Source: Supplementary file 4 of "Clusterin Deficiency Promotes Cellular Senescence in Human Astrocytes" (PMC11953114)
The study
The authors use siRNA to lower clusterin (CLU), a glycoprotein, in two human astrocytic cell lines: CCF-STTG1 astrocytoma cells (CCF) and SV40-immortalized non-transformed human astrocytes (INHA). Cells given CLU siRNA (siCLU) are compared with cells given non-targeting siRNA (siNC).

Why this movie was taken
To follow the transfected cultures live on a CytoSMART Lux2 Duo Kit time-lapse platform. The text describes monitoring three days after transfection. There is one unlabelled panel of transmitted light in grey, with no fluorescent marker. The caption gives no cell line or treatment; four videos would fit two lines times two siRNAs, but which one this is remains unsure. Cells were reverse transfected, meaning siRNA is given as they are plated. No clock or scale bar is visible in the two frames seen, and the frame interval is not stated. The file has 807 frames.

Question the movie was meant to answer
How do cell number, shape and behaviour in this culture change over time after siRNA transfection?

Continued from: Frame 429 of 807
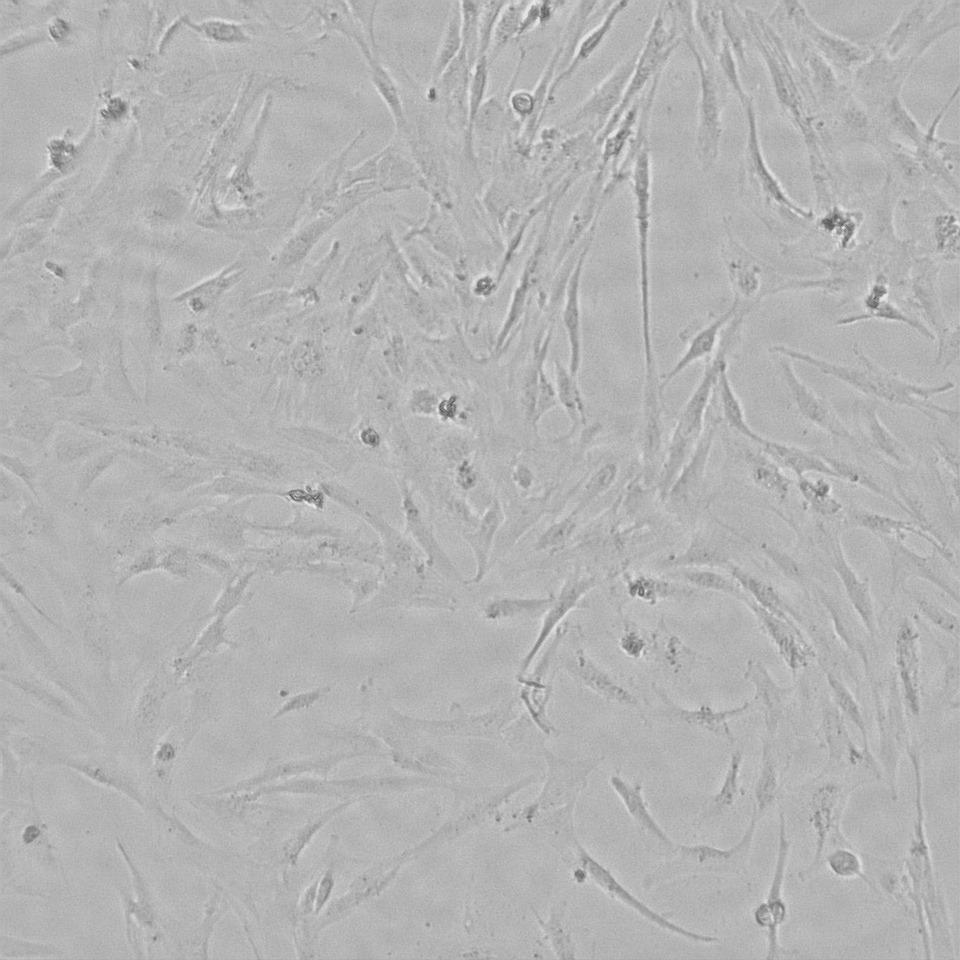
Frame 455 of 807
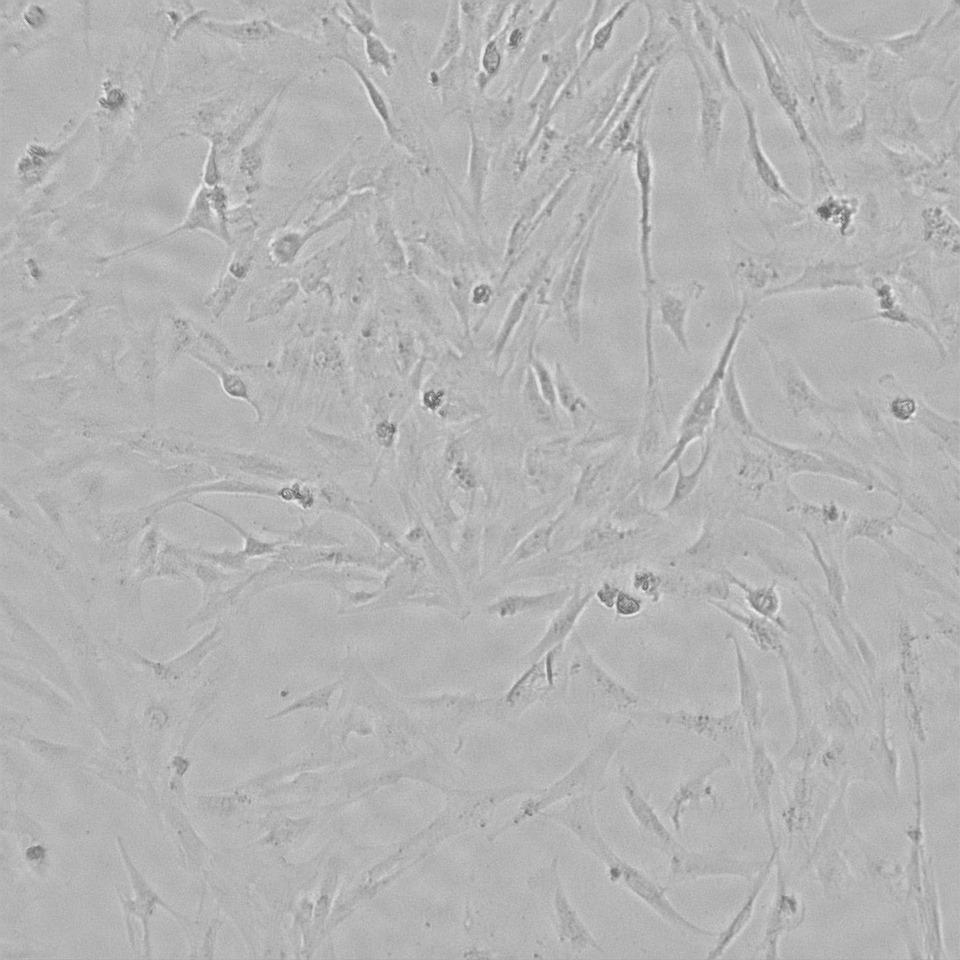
The culture is still dividing while individual cells reverse polarity and migrate. Left of the central patch, a cell round at frame 442 is two-lobed by 446, and spindle-shaped processes extend there by 455. The pair near the lower edge has also given way to elongated cells, supporting completed division. In the right-hand band, another cell draws in and rounds between 446 and 455 while keeping its processes, probably entering mitosis. A neighbour there, balled up on a thin process at 439 to 447, is a chain of dark, stretched bodies at 451 and a spindle at 455, probably a division along its own track. A round cell nearer the right edge persists from 442 to 455, so its fate is open.

Beside the long thin cell, a spindle cell contracts by 433, extends a new front away from its bundle, detaches and crosses into the gap. Probably actomyosin collapsed its old axis before Rac-driven protrusion set another.

Dark bodies gather at the lower gap's edge by 433, probably hauled by living cells. The collapsed cell left of the patch remains compact, dark and lobed to 455 without spreading, as expected of a dead cell. The siRNA remains unidentified.

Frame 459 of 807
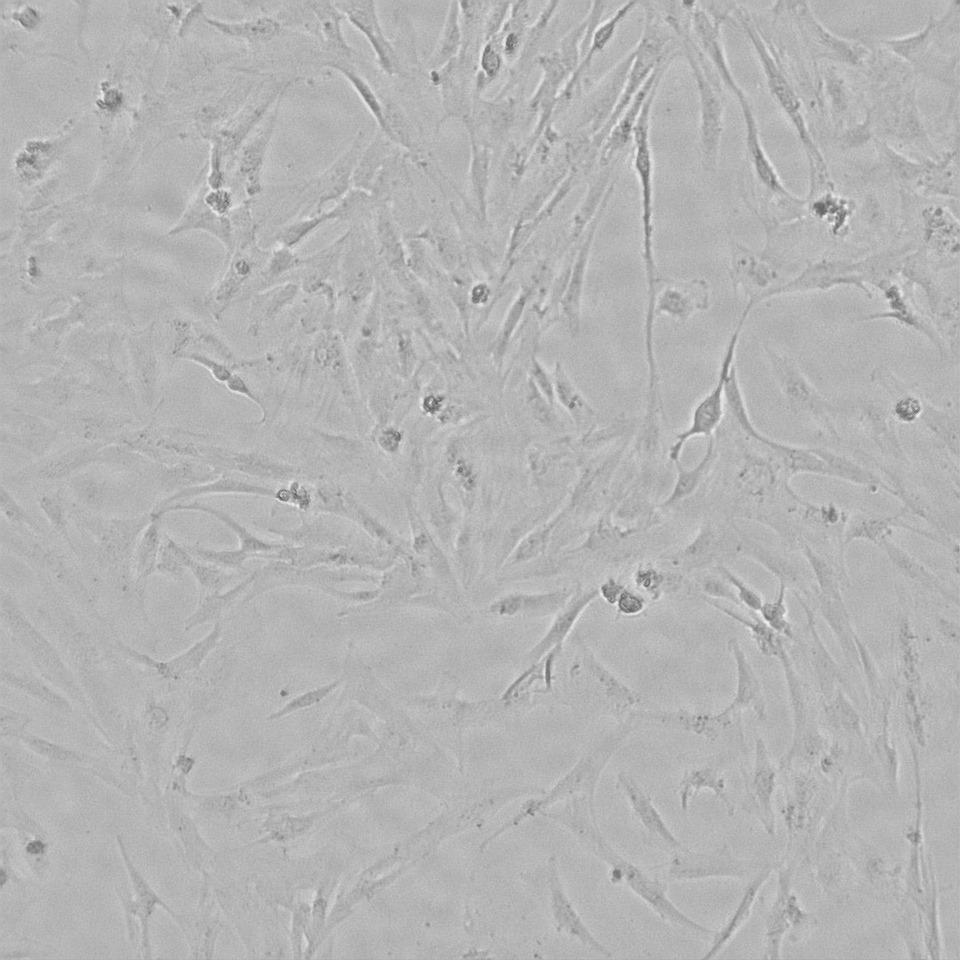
The cells are completing divisions without giving up their long processes. In the right-hand band, the cell that was rounding in my last note is two bodies by frame 456, and both are drawn out with processes by 459, confirming mitosis. Left of the central patch, a swollen spindle cell becomes two bodies in line by 459, its thin ends still extended. Probably these processes and retraction fibres orient the spindle through cortical force generators, so daughters separate along the old cell axis and respread along existing tracks.

Beside the open gap, a spindle cell shortens and swells around its nucleus while its lower end draws back, and a faint bar crosses the swelling by 459. It is probably reaching metaphase while still stretched between its anchors. The small cell within the gap loses its pointed tail and broadens a thin fringe opposite, consistent with rear contraction coupled to lamellipodial advance. The round cell near the right edge looks more knobbly but remains unresolved.

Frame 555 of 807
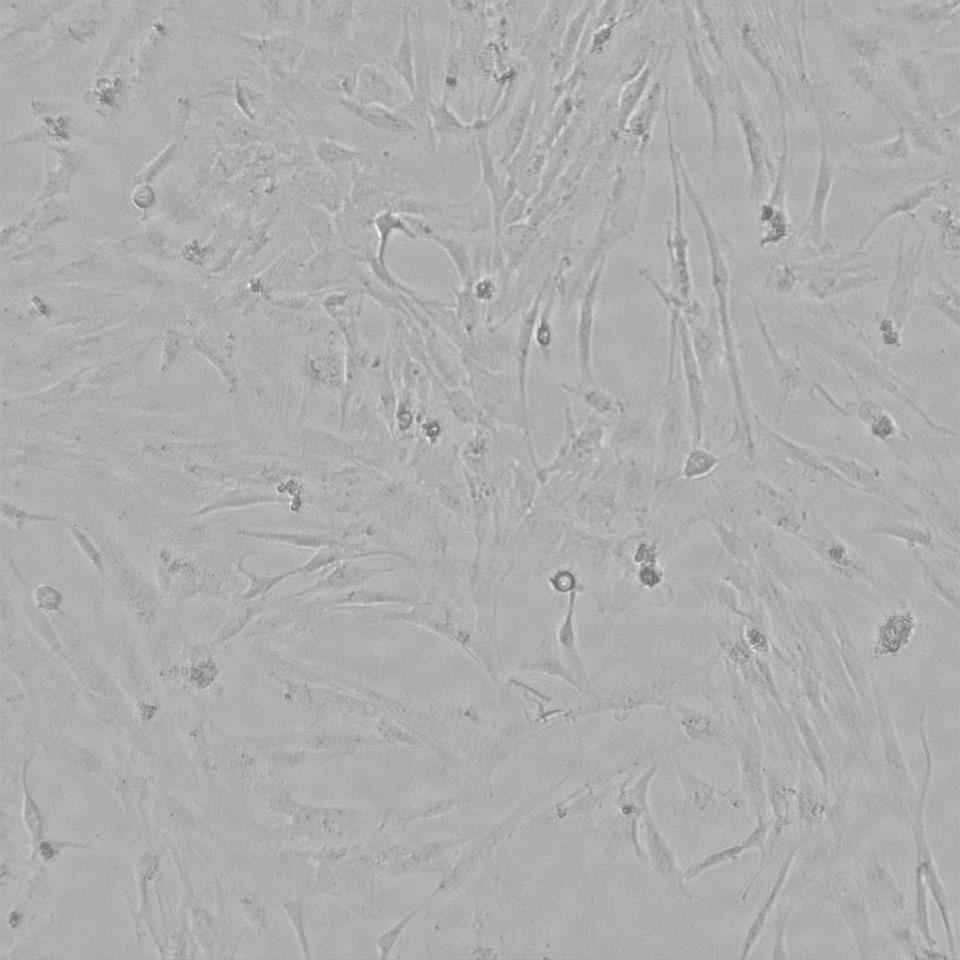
The culture is still proliferating, and the open gap beside the long thin cell is becoming a track of parallel cells. The small cell there elongates by frame 491, and several spindle cells lie alongside it by 507, probably sharing an axis through contact guidance. The swollen spindle cell beside the gap was in mitosis: its bar is sharp at 463, it is a tight pair at 465, and by 469 two daughters stretch apart, one with a ruffling front climbing the track. Only a thin branched strand is left between the old anchor points at 491.

Just left of that gap, a cell round on a thin process at 523, with a faint bar, is a pair by 539, and ragged spread cells lie there by 555. In the lower gap, a pair at 507 gives way to spread daughters by 523.

The unresolved round cell near the right edge darkens into lobes, and from about 475 a pale blister stands out beside it and remains at 555. It is probably dead, its membrane having lost control of volume. A large granular mass below it is there by 539, probably a drifting clump that settled. By 547 a cell has also rounded at the tip of a spindle cell above the lower gap; mitosis or detachment remains possible.

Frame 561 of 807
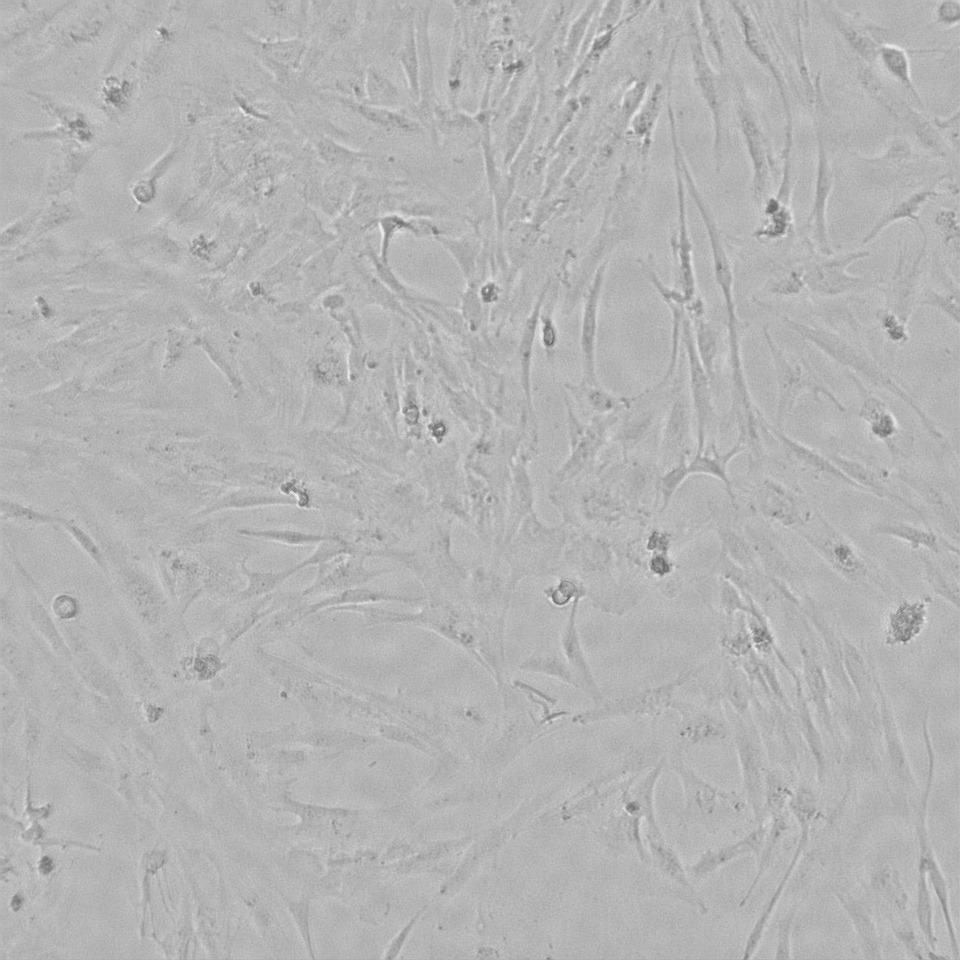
The cells are dividing with different degrees of rounding, and the round cell above the lower gap now looks mitotic: it is round through frame 557 and two-lobed by 559, with two adjoining rounded outlines at 561. That favours cytokinesis over detachment. What looked like its stalk is a neighbouring spindle cell with its own thick middle, which may help hold it in place.

At the foot of the parallel track, a compact, angular cell becomes two bodies joined by a narrow waist by 559, then a broad arch anchored at both ends by 560 to 561. Probably it divided while keeping much of its adhesion, and the daughters respread quickly along existing contacts. Because the waist is no longer distinct, furrow regression or simple reshaping of one cell remains possible.

Near the lower left corner, a spindle cell draws up into a ball on thin fibres by 557 and is two ragged, branched bodies in contact by 561, a rapid division with almost no pause between splitting and reaching out. A swollen, tapered cell near the upper right is probably starting to round. The siRNA remains unidentified.

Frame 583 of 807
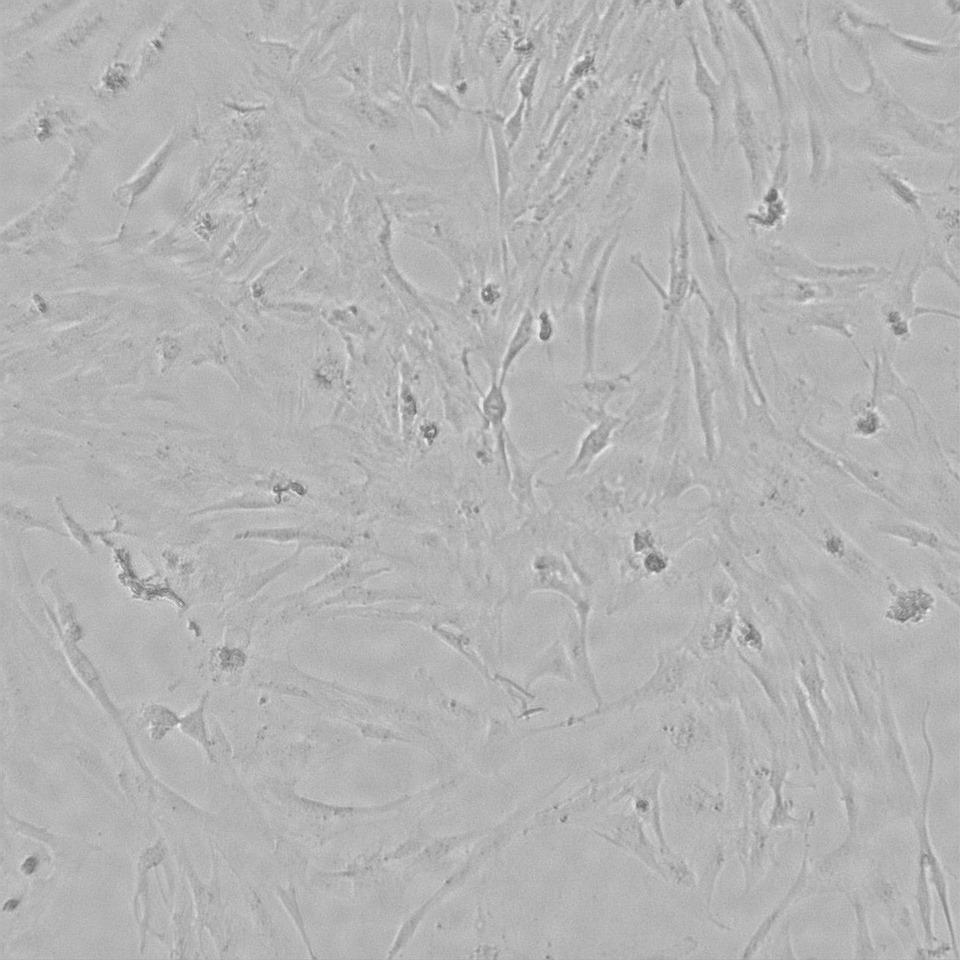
The culture goes through a burst of divisions in which most cells keep their processes, and three cells from my last note progress. The tapered cell at upper right is round by frame 565, a pair by 568 and a spindle by 583. The two rounded bodies above the lower gap flatten along its edge, the second only from about 577, supporting mitosis. The arch also spreads into the sheet, but two daughters never become distinct.

In the right-hand sheet, a spindle cell swells by 568, is two bodies in line at 576 and is spreading by 583. At lower left, a cell rounded from 572 to 579, with a bar across it, splits by 581 and becomes two fans joined by a narrow neck, probably an intercellular bridge stretched as the daughters' adhesions pull apart. Near the central patch, another swells between long processes and carries a bar by 581, probably a metaphase plate.

Above the lower-left pair, a cell does not finish. It swells between two taut processes with a bar across it at 573 to 575, turns dark and granular at 577, and is a jagged dark mass by 581 to 583. Probably it died abruptly in mitosis; no daughter is seen leaving the mass. The siRNA remains unidentified.

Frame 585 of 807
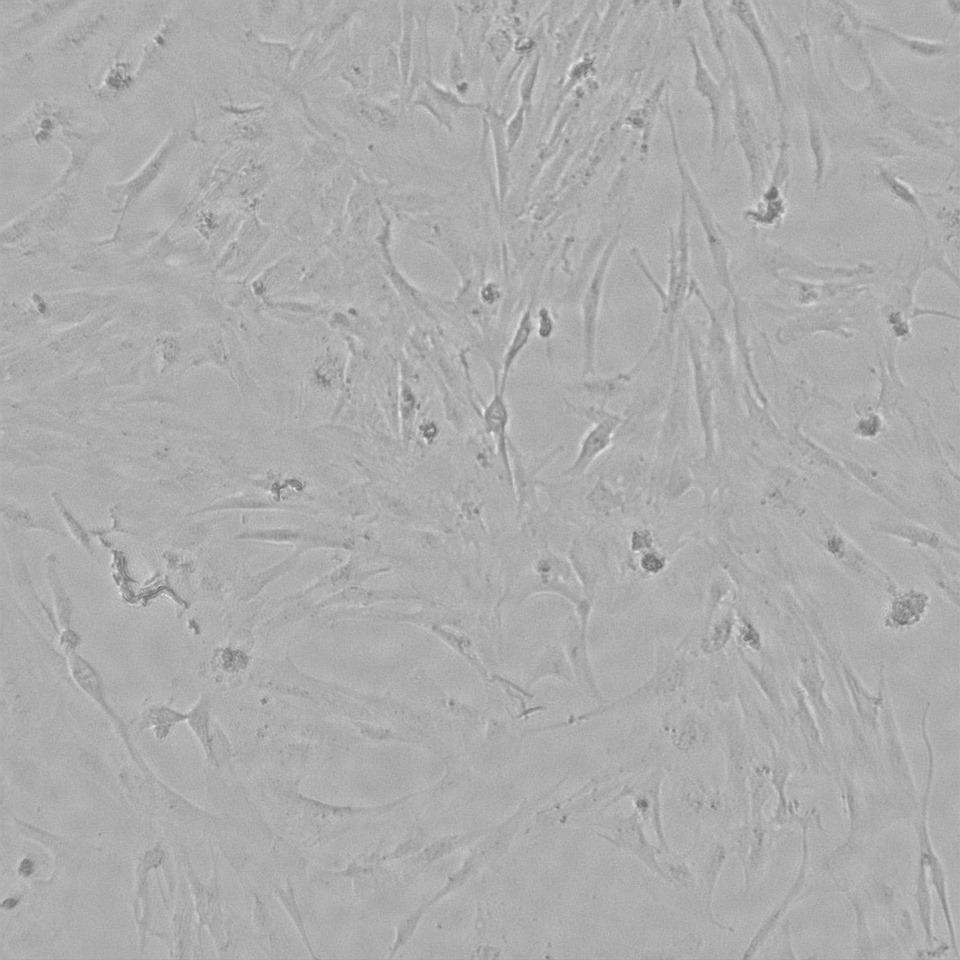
Two cells are in division without giving up their long axes. The one beside the central patch becomes a more compact, sharply outlined body with its bar still in place, and the branched foot of its lower process thins to a straight strand. A long spindle cell at lower left bulges around its nucleus within these two frames, its far process still extended, and a faint bar crosses the bulge by 585. Probably cortical tension is rising as broad adhesions are released, with the processes kept as anchors; neither cell has split.

Nearby, the two-fan pair stays joined by its narrow neck while the rounder half becomes more ragged and spread, consistent with daughters re-adhering before abscission.

The jagged dark mass narrows into sharply creased, wiry folds, still linked to a spindle cell at one end. Because it formed from a single barred cell, it is probably that cell's collapsed body, crumpled and drawn out by neighbours' pull. It shows no separating blebs, so the death is not a typical beaded apoptosis. The siRNA remains unidentified.

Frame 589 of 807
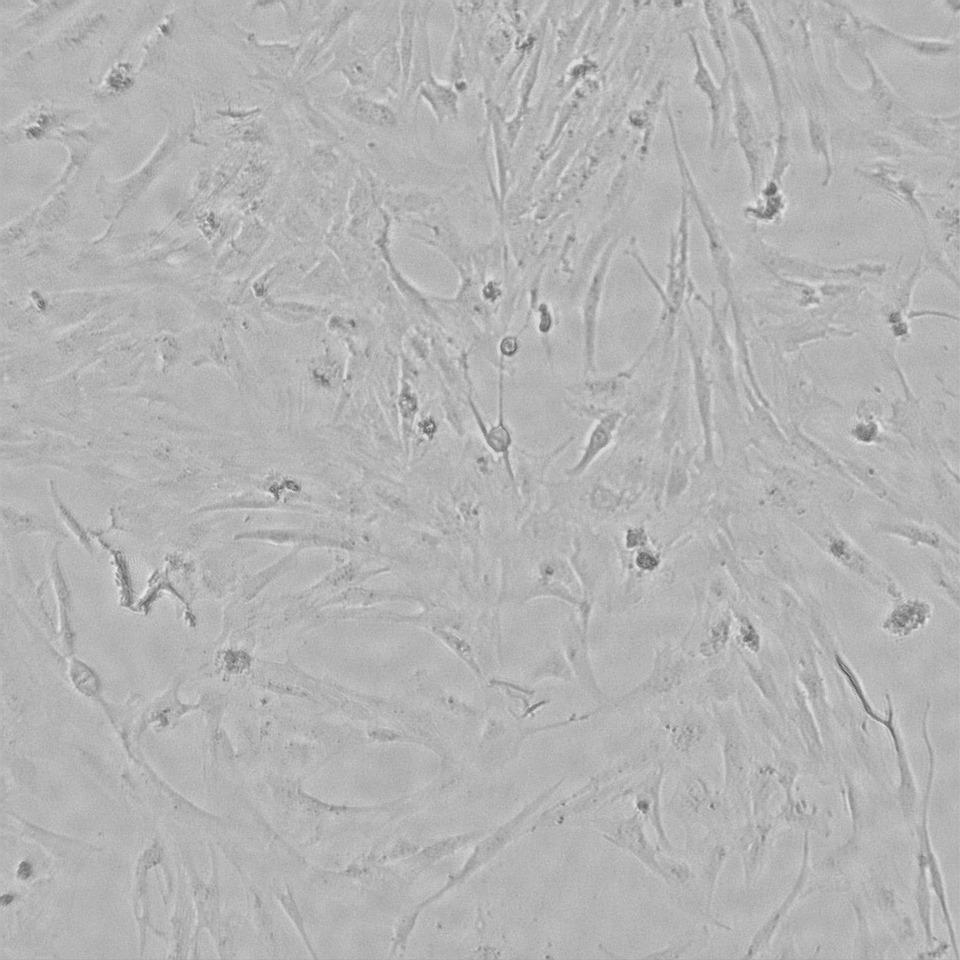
Tension is reshaping cells within a few frames. Beside the central patch, the mitotic cell rounds further and shifts along its lower process, while the spindle cell above it contracts to a bulb by frame 587 and a small sphere by 588. One taut thread still joins them. They may be sisters entering mitosis nearly in step, but the upper cell is small and collapsed quickly, so sudden loss of adhesion is also possible.

At lower left, the bulging cell becomes a compact oval with a faint bar, probably a metaphase plate, its long processes still extended. In the two-fan pair nearby, the rounder half flattens and the neck becomes less distinct, supporting daughter respreading.

In the right-hand band, a flat cell lay at the spot until 583; a forked outline is there at 585 and a sharp dark crease by 587, continuous with a spindle process. Probably a thin cell or its margin lost its grip and was rolled up by contractile pull. It differs from the jagged mass, which came from a swollen, barred cell and now folds into fewer, straighter segments. What the crease is made of is not shown, and the siRNA remains unidentified.

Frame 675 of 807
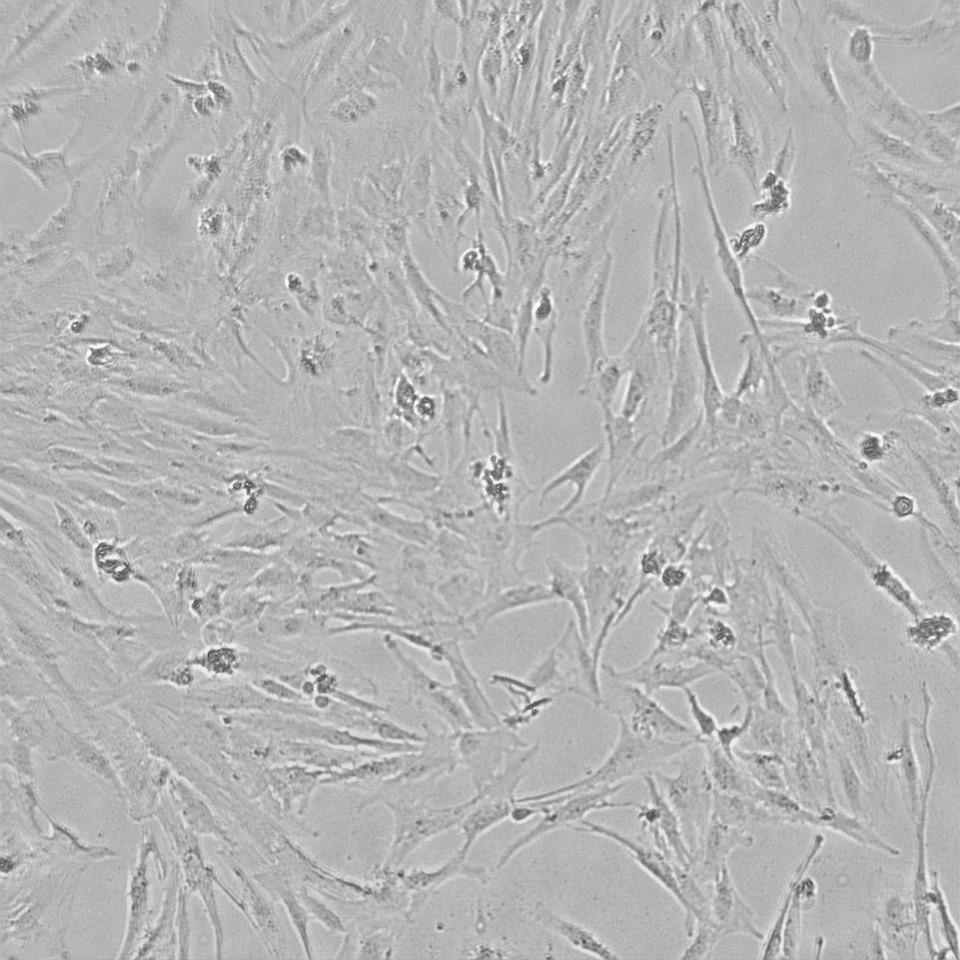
The culture keeps dividing, but losses are now more evident. Beside the central patch, the mitotic cell stays round with its bar unsplit through frame 603, breaks into dark lobes by 609 and is a cluster of separate beads by 661 to 675, probably apoptosis after a stalled metaphase. The small sphere above it draws out again by 603 and is spread by 609, so its collapse was reversible. Another beaded cluster appears in the lower-left sheet by 632 and persists.

Other mitoses go through. At lower left, the barred oval is a pair by 595 and spread by 603. Across the gap from the patch, a spindle cell balls up on a thin process at 609, is two bodies at 617 and spindles by 623. In the lower right sheet, a cell compacts by 669 and is two dark, angular bodies at 673 to 675. Near the right-hand strands, a spindle cell rounds by 659 and stays strung on its thread, unresolved.

The jagged mass lasts through 646, then coils into a ball by 661, and the right-hand crease sheds beads at 603 and shortens to a rod, supporting remnants crumpled by cell traction. Aligned sheets surround persistent gaps, but contrast rises sharply from about 655 to 667 and may exaggerate crowding and dark bodies.

